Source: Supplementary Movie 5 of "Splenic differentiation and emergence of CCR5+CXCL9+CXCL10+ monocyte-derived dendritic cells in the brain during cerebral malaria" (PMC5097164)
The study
The authors infect mice with Plasmodium berghei ANKA (PbA) and study MO-DCs in spleen and brain, including the role of the chemokine receptor CCR5.

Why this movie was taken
It is one of six intravital movies of labelled cells transferred into mice. By its caption, a MO-DC-enriched population (CD11b+ CD11c+) from spleens of CCR5-/- mice, 5 days after infection, was labelled with CFSE (green) and injected intravenously, one million cells, into a PbA-infected wild-type C57BL/6 mouse. Anti-CD31-PE (red) marks vascular endothelium. The anaesthetised mouse was imaged by confocal microscopy (20x objective) through a cranial window over the parietal cortex, dura intact, 15-30 min after transfer. Single panel; the printed clock appears to run from about 1 to 15 min. No scale bar is visible. Unsure: Movies 3-6 share one caption, although the text also describes CCR5-/- recipients, so the donor or recipient genotype here could differ.

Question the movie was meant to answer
Are transferred labelled cells seen in this field, where are they relative to the vessels, and do they move?

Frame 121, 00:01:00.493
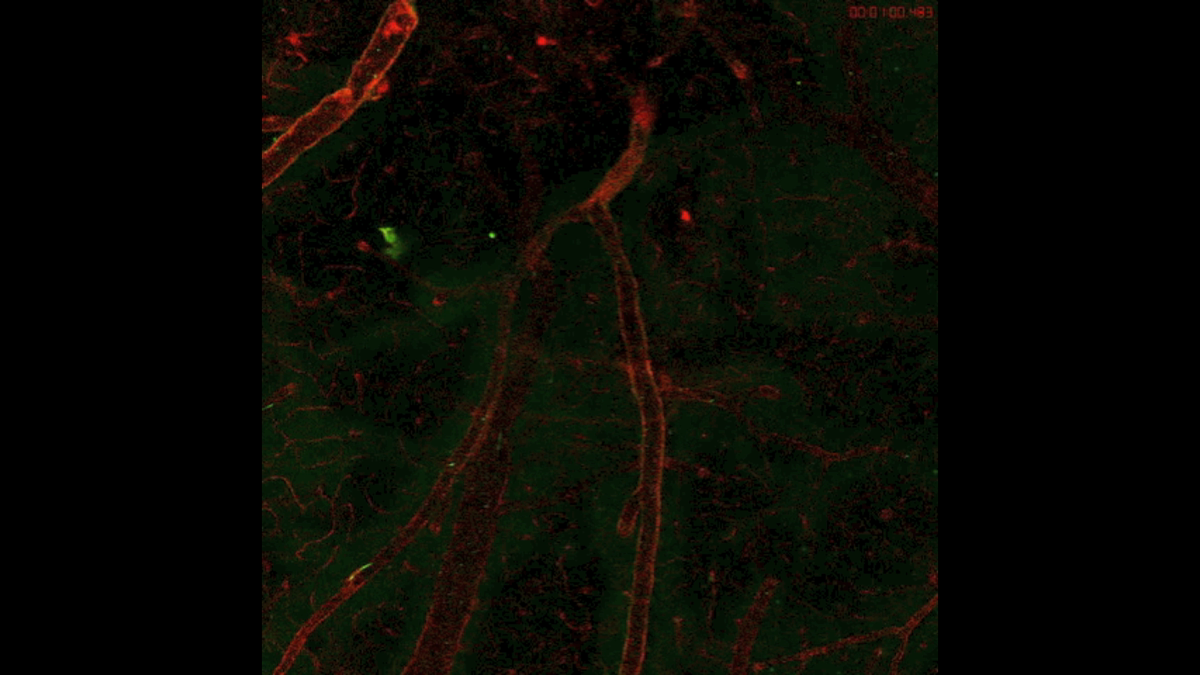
The system is the interface between blood and brain at the mouse cortical surface: pial vessels branch over the cortex and feed or drain finer microvessels, and their endothelium decides which circulating leukocytes stop. Anti-CD31 outlines that endothelium, with paired walls around a darker lumen in the larger vessels, including a trunk that forks in two. In cerebral malaria, parasitised red cells and inflammatory cytokines activate brain endothelium, and in PbA-infected mice monocytes roll along and adhere to brain venules (PMC4102563). The movie's title card names CCR5-knockout donor cells in an infected wild-type host, so the experiment asks whether infused MO-DCs lacking CCR5 still reach and hold on to these vessels.

At this early moment CFSE signal is sparse. One compact round spot, about as wide as a fine capillary, is the best candidate for a transferred cell, but it lies away from any clearly outlined wall. A larger, irregular, partly blurred body near a thin vessel could be a spread cell, a cluster, or an autofluorescent resident cell. A thin, two-part streak runs along the wall of the left branch, perhaps a cell flattened on the endothelium or stretched by flow. Tiny specks also mark the most strongly CD31-labelled vessel, one of them against its wall. No crowd of cells lines the vessels. One frame cannot show arrest or movement, nor separate luminal from perivascular cells.

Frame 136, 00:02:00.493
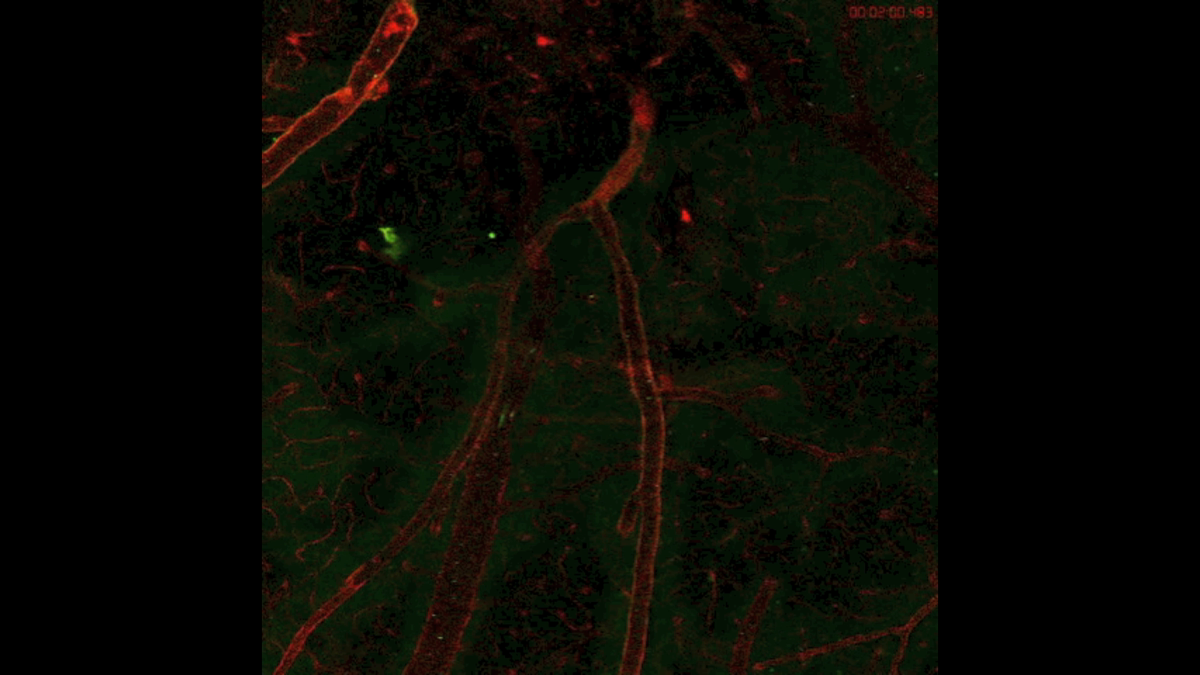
Blood flow is probably carrying CFSE-labelled cells through these vessels, with little lasting capture so far. The streak along the left branch has gone a minute later, so it was not a cell firmly arrested there; it was more likely a passing or briefly tethered cell, though a slight focus change could also hide it. Short CFSE streaks now lie inside the wide, weakly CD31-outlined vessel beside that branch, probably a vein, where only a fainter one was visible before. They run along the vessel axis, as expected if flowing cells are smeared while the laser scans. Rolling cells could look similar, and one-minute sampling cannot tell whether any streak is the same cell.

The compact round spot and the irregular body have kept their positions and shapes. That fits a lodged cell or resident autofluorescent tissue, but neither is clearly attached to endothelium. Nothing here shows that missing CCR5 causes the lack of capture.

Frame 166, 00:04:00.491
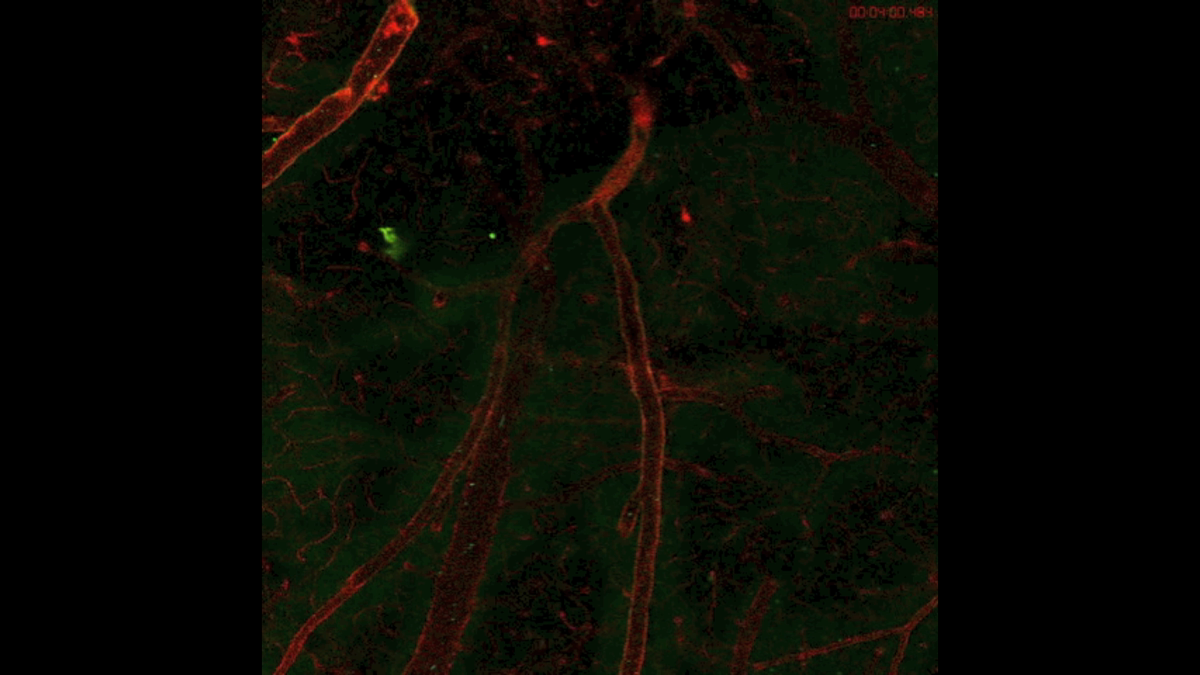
Circulating cells seem to keep passing through these vessels without collecting on the endothelium. The short CFSE streaks in the wide, probably venous vessel at two minutes are gone a minute later, when another lies near its upper edge. By four minutes that one has gone too, and only a few faint streaks remain, spread along the wide vessel. This turnover fits transit or contacts shorter than a minute. The streaks are much dimmer than the round spot, as expected if a moving cell is only briefly under the laser, though weakly fluorescent blood cells or debris could look the same.

The lower left branch behaves differently. At three minutes a streak returns there in the same two parts, at the same place on the wall as the one seen at one minute, and by four minutes it is gone again. The surrounding CD31-labelled wall looks the same in all these scans, so focus is a weak explanation. Successive cells may follow or briefly hold on to the same stretch of endothelium, but one attached object that flickers in and out of view is also possible.

The round spot and irregular body again stay put, so neither shows crawling. A tiny spot against the wall of the strongly CD31-labelled vessel also persists, possibly an adherent cell or fragment.

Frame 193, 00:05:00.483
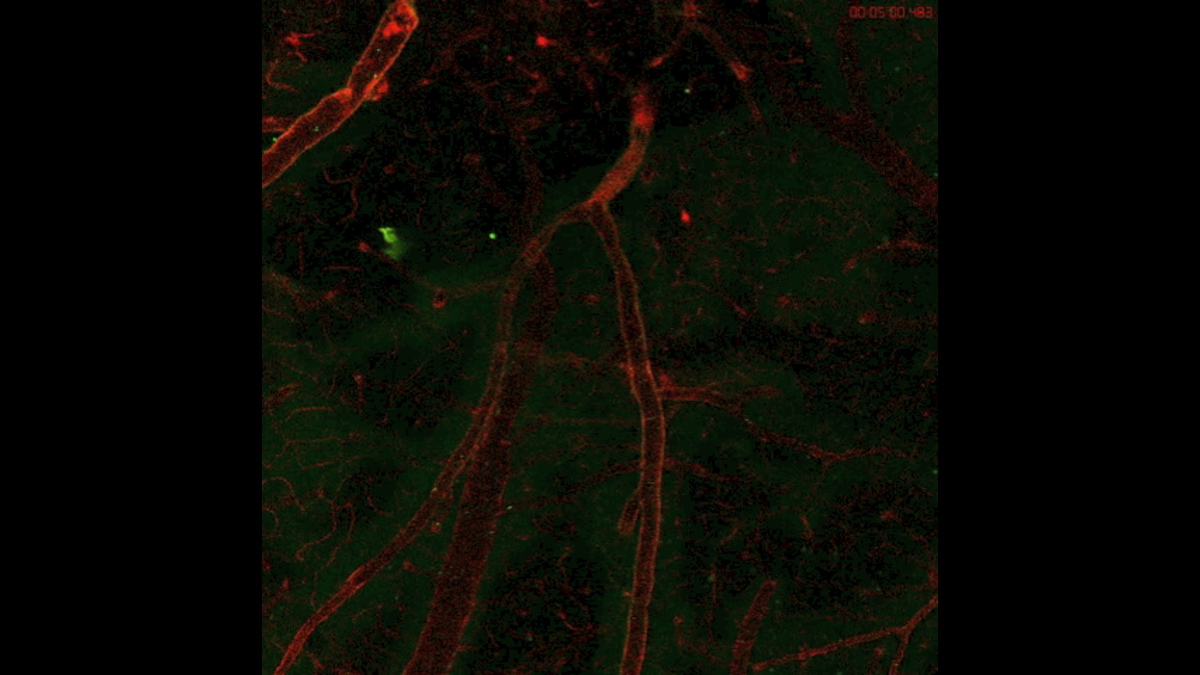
Circulating cells still seem to pass through faster than they collect, but one new candidate for a stopped or slowed cell has appeared. A compact CFSE spot, smaller and dimmer than the round one, now lies between the upper end of the trunk and a nearby fine vessel, where there was none a minute earlier. Its round shape suggests a cell that barely moved while the laser crossed it, unlike the smeared streaks. It may sit in a capillary too weakly CD31-labelled to see, but a slight focus shift, which also seems to sharpen some small vessels, could have brought it into view. Only its persistence would show arrest.

The faint streaks along the wide, probably venous vessel have been replaced by one short streak at its edge, and small specks lie in the left branch and the strongly labelled vessel, which again suggests turnover. The round spot, irregular body and wall-associated speck stay put, consistent with lodged or resident material, and none shows crawling.

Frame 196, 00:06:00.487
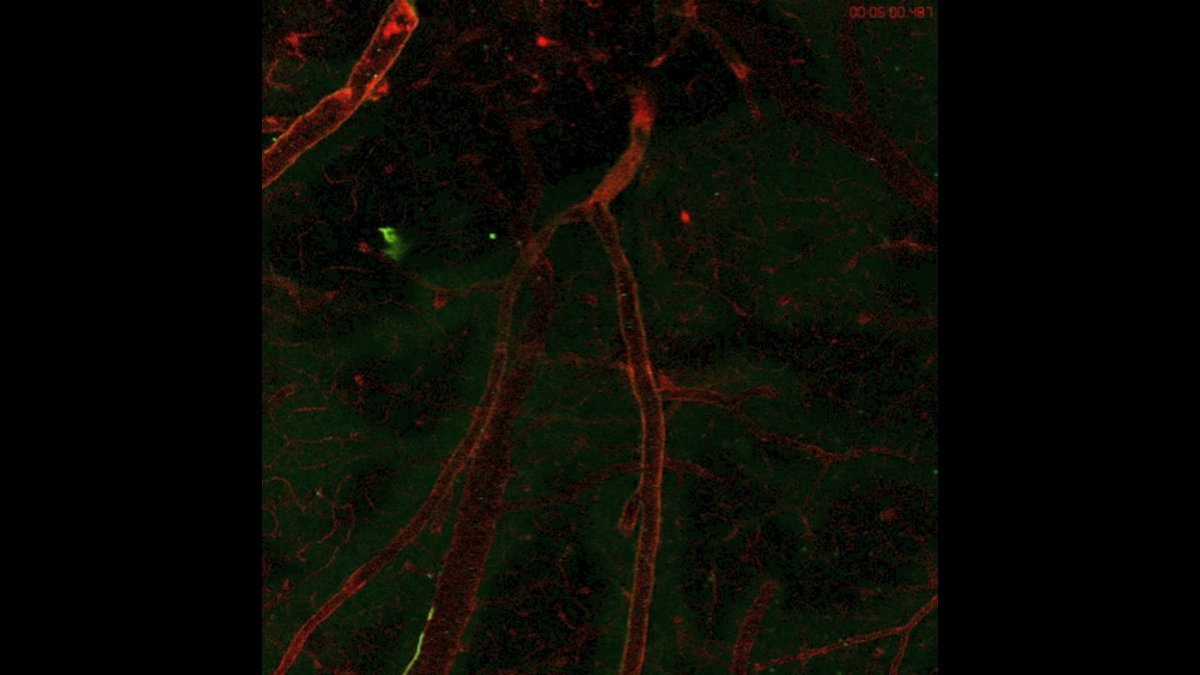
A CFSE-labelled cell has probably been caught travelling along the wall of the wide, probably venous vessel. A long, thin, bright line absent a minute earlier now follows that vessel's edge and leaves the field, with a small spot just upstream or downstream of it. The line is much longer than a single dendritic cell is likely to be, so it probably records a path: a cell moving roughly in step with the scan would be drawn out like this. Its position fits a cell near the endothelium or in a fine vessel alongside. A stretched cell or an autofluorescent fibre is also possible, and one frame cannot tell rolling from free flow.

The compact spot that appeared near the trunk's upper end has gone, so it was not lasting arrest at that site, unless focus shifted. The specks in the left branch and at the vein's edge have also gone, again favouring brief passage. The bright round spot, irregular body and wall-associated speck stay put, with no visible crawling.

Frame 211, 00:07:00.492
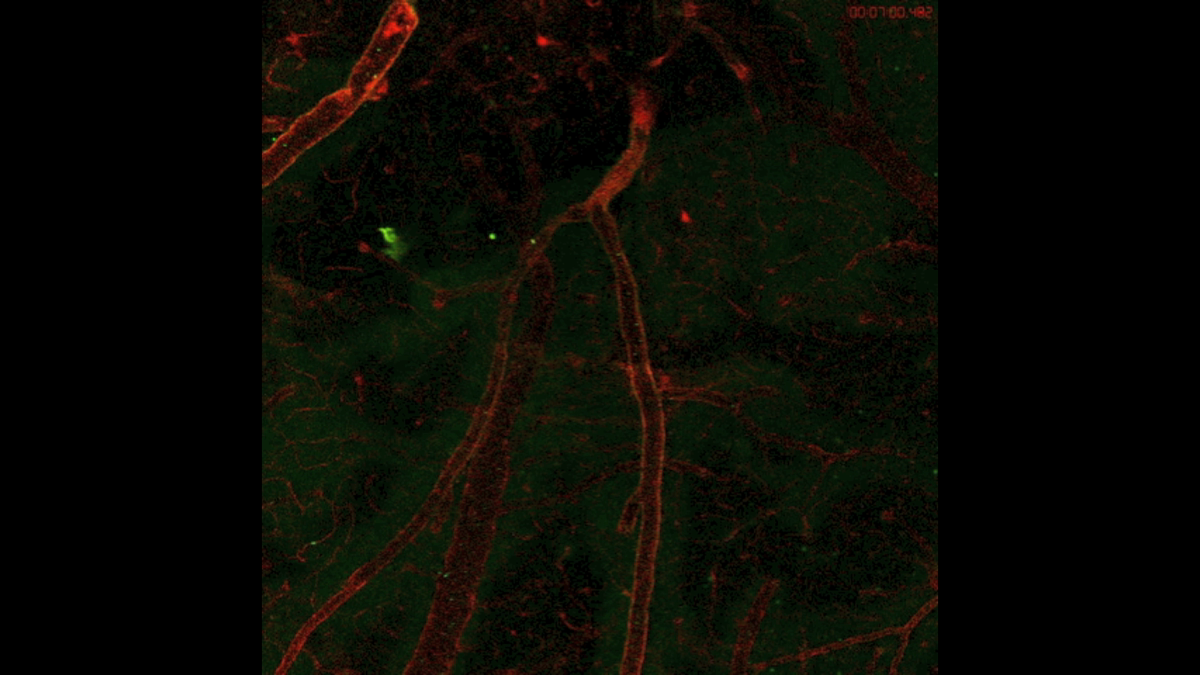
The long CFSE line along the edge of the wide, probably venous vessel has gone within a minute. This favours a moving cell drawn out along its path over a fixed fibre or a firmly spread cell, especially as the vessel wall it followed is still in view. Only tiny specks remain at that edge, close to where the small spot was, and they could be the same slowed cell or new arrivals.

A brighter compact spot now lies where the left branch crosses the inflow end of the wide vessel, where at most a faint speck was visible nearby. The two vessels overlap there, so it could be in either. Its round shape fits a cell slowed or briefly tethered at the endothelium, but whether it is luminal or arrested is unresolved. A speck in a fine capillary loop farther left is also new, while an earlier one higher in the loop has faded; one cell creeping along it is possible but unproven.

The round spot, irregular body and wall-associated speck stay put, so lasting accumulation is still not evident.

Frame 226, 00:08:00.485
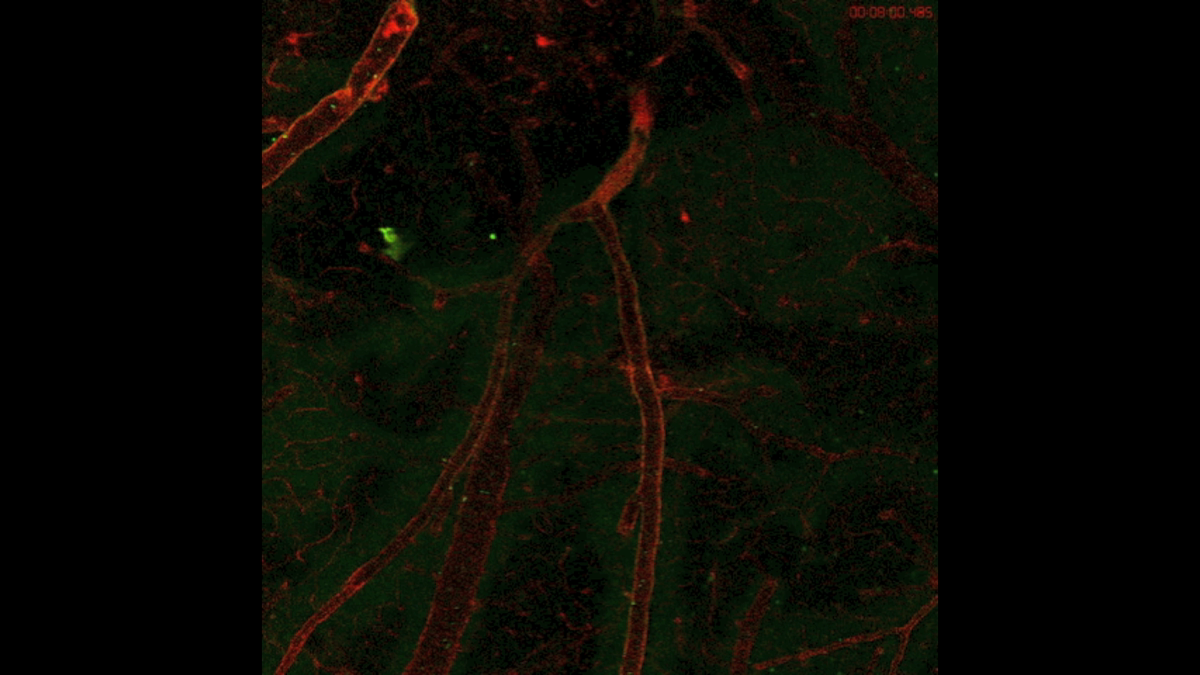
Labelled cells are probably still making brief contacts with these vessels rather than settling on them. The compact CFSE spot at the crossing of the left branch and the wide vessel has gone within a minute, as has the speck in the capillary loop, so neither shows lasting arrest or supports slow creeping. The specks at the edge of the wide, probably venous vessel have also gone from that site. New ones lie farther up, where the vein runs beside the left branch: several small spots on or between the neighbouring walls, and a short dash inside the vein. The dash crosses the vessel axis, as a fast cell caught in only a few scan lines might. Nothing links old spots to new ones.

The strongly CD31-labelled vessel now carries a few more specks near its walls, perhaps slowed cells or fragments. Some fine vessels look different, so a small focus shift may contribute. The round spot, irregular body and earlier wall-associated speck remain in place without visible crawling.

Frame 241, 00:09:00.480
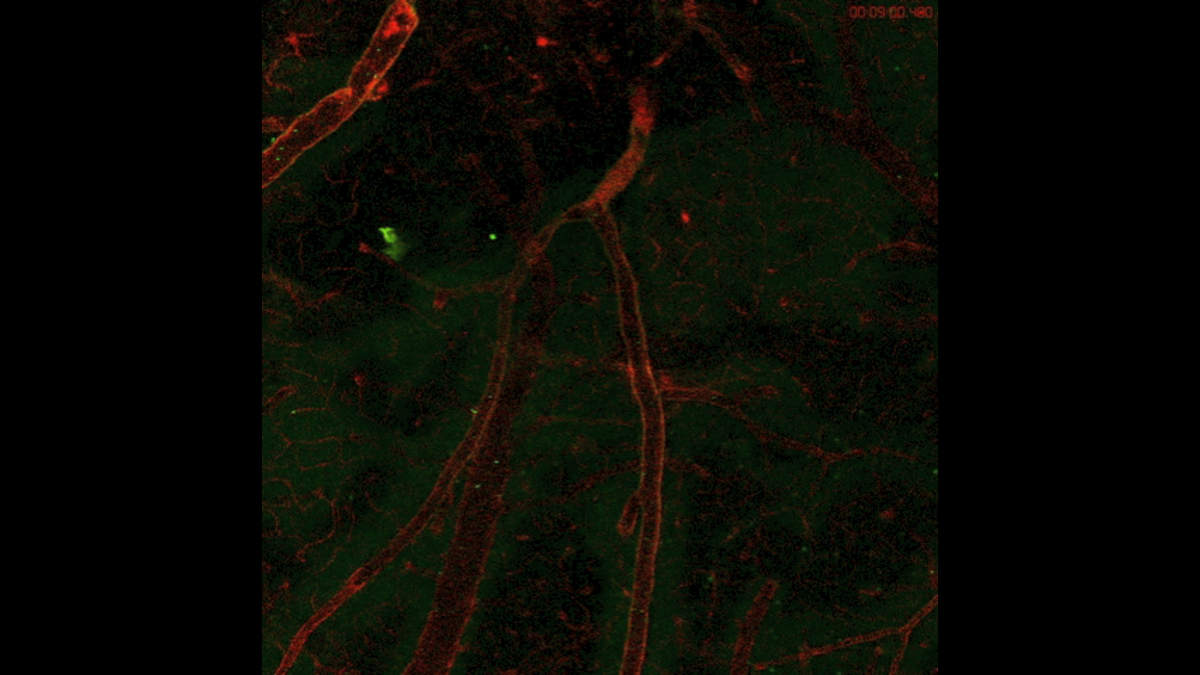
The wide, probably venous vessel still seems to carry labelled cells without retaining them. The CFSE spots on and between its wall and that of the left branch have disappeared within a minute, as has the crosswise dash inside it, so none of them shows lasting arrest. Two new small spots now lie within the vein's outline, away from its side walls. That fits cells in the bloodstream, although a cell touching the roof or floor of the vessel would look the same in a single optical plane.

Another short CFSE mark has appeared at the outer wall of the left branch, upstream or downstream of the lost spots. It could be a briefly tethered cell, but nothing identifies it as one of the earlier ones. A small streak among the capillaries farther left is also new. In and beside the strongly CD31-labelled vessel two populations now separate: the specks that arrived in the last scan have been replaced by others, while three small ones have stayed at the same sites since the first scan. Those three could be adherent cells, stuck fragments or autofluorescent granules; they are smaller than the round spot.

Fine vessels again look slightly different, so focus may explain some losses. The round spot and irregular body persist.

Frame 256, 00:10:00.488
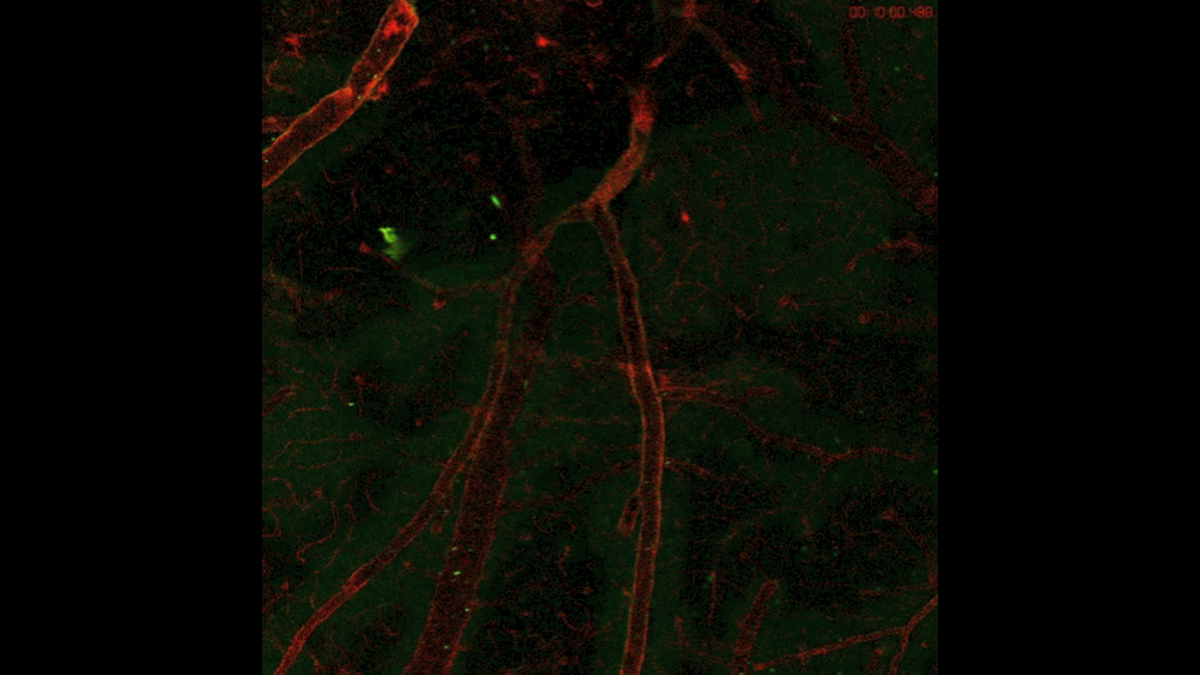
A CFSE-labelled cell is probably entering the wide vein through a small tributary. A bright, solid, rod-shaped body now lies above the round spot, where nothing was visible a minute ago. It is brighter and fuller than most passing streaks, so it is one of the best candidates yet for a transferred MO-DC. It lies inside a faint, weakly CD31-labelled vessel that leads toward the wide vessel's upper end, and its long axis follows that vessel. The tributary is about three times as wide as the rod, so the cell is unlikely to be squeezed into shape by its walls. Slow movement along the vessel while the laser scanned, or a cell elongated by rolling or tethering, explains the rod better. The round spot beside it is unchanged, so the rod is not that spot moving, and a large local focus shift is less likely.

The wide, probably venous vessel again exchanged its signals: its two earlier spots are gone, and several spots and a brighter short dash lie elsewhere within it, consistent with continuing transit. The mark at the left branch's outer wall has also gone, so it was not lasting arrest. The irregular body remains in place.

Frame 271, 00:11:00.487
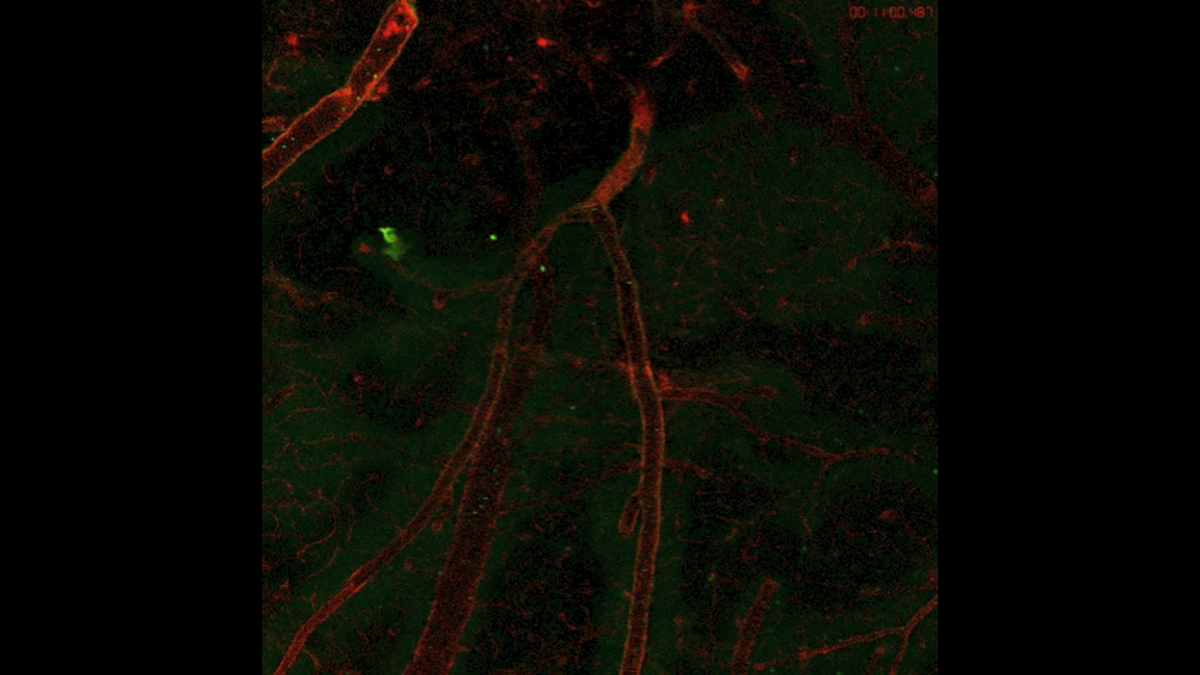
The rod-shaped cell did not lodge: it has gone from the tributary within a minute, while the round spot and irregular body beside it remain sharp, so a focus shift is a weak explanation. It was more likely a CFSE-labelled cell moving slowly or briefly tethered there, then carried on.

A smaller compact spot now lies at the upper end of the wide, probably venous vessel, just past where the left branch crosses it. The tributary that held the rod leads to this place, so the same cell may have drained into the vein. Fainter spots lay near here at one, four and six minutes with no rod before them, however, so a second cell is equally possible.

Farther along the wide vessel, the previous spots have been replaced by several faint dashes at new sites. Faint streaks also lie at the fork and a dash in the right branch, suggesting that labelled material passes through these branches too. Specks in the strongly CD31-labelled vessel have partly rearranged around the three that stay in place, so new arrivals still show no lasting capture.

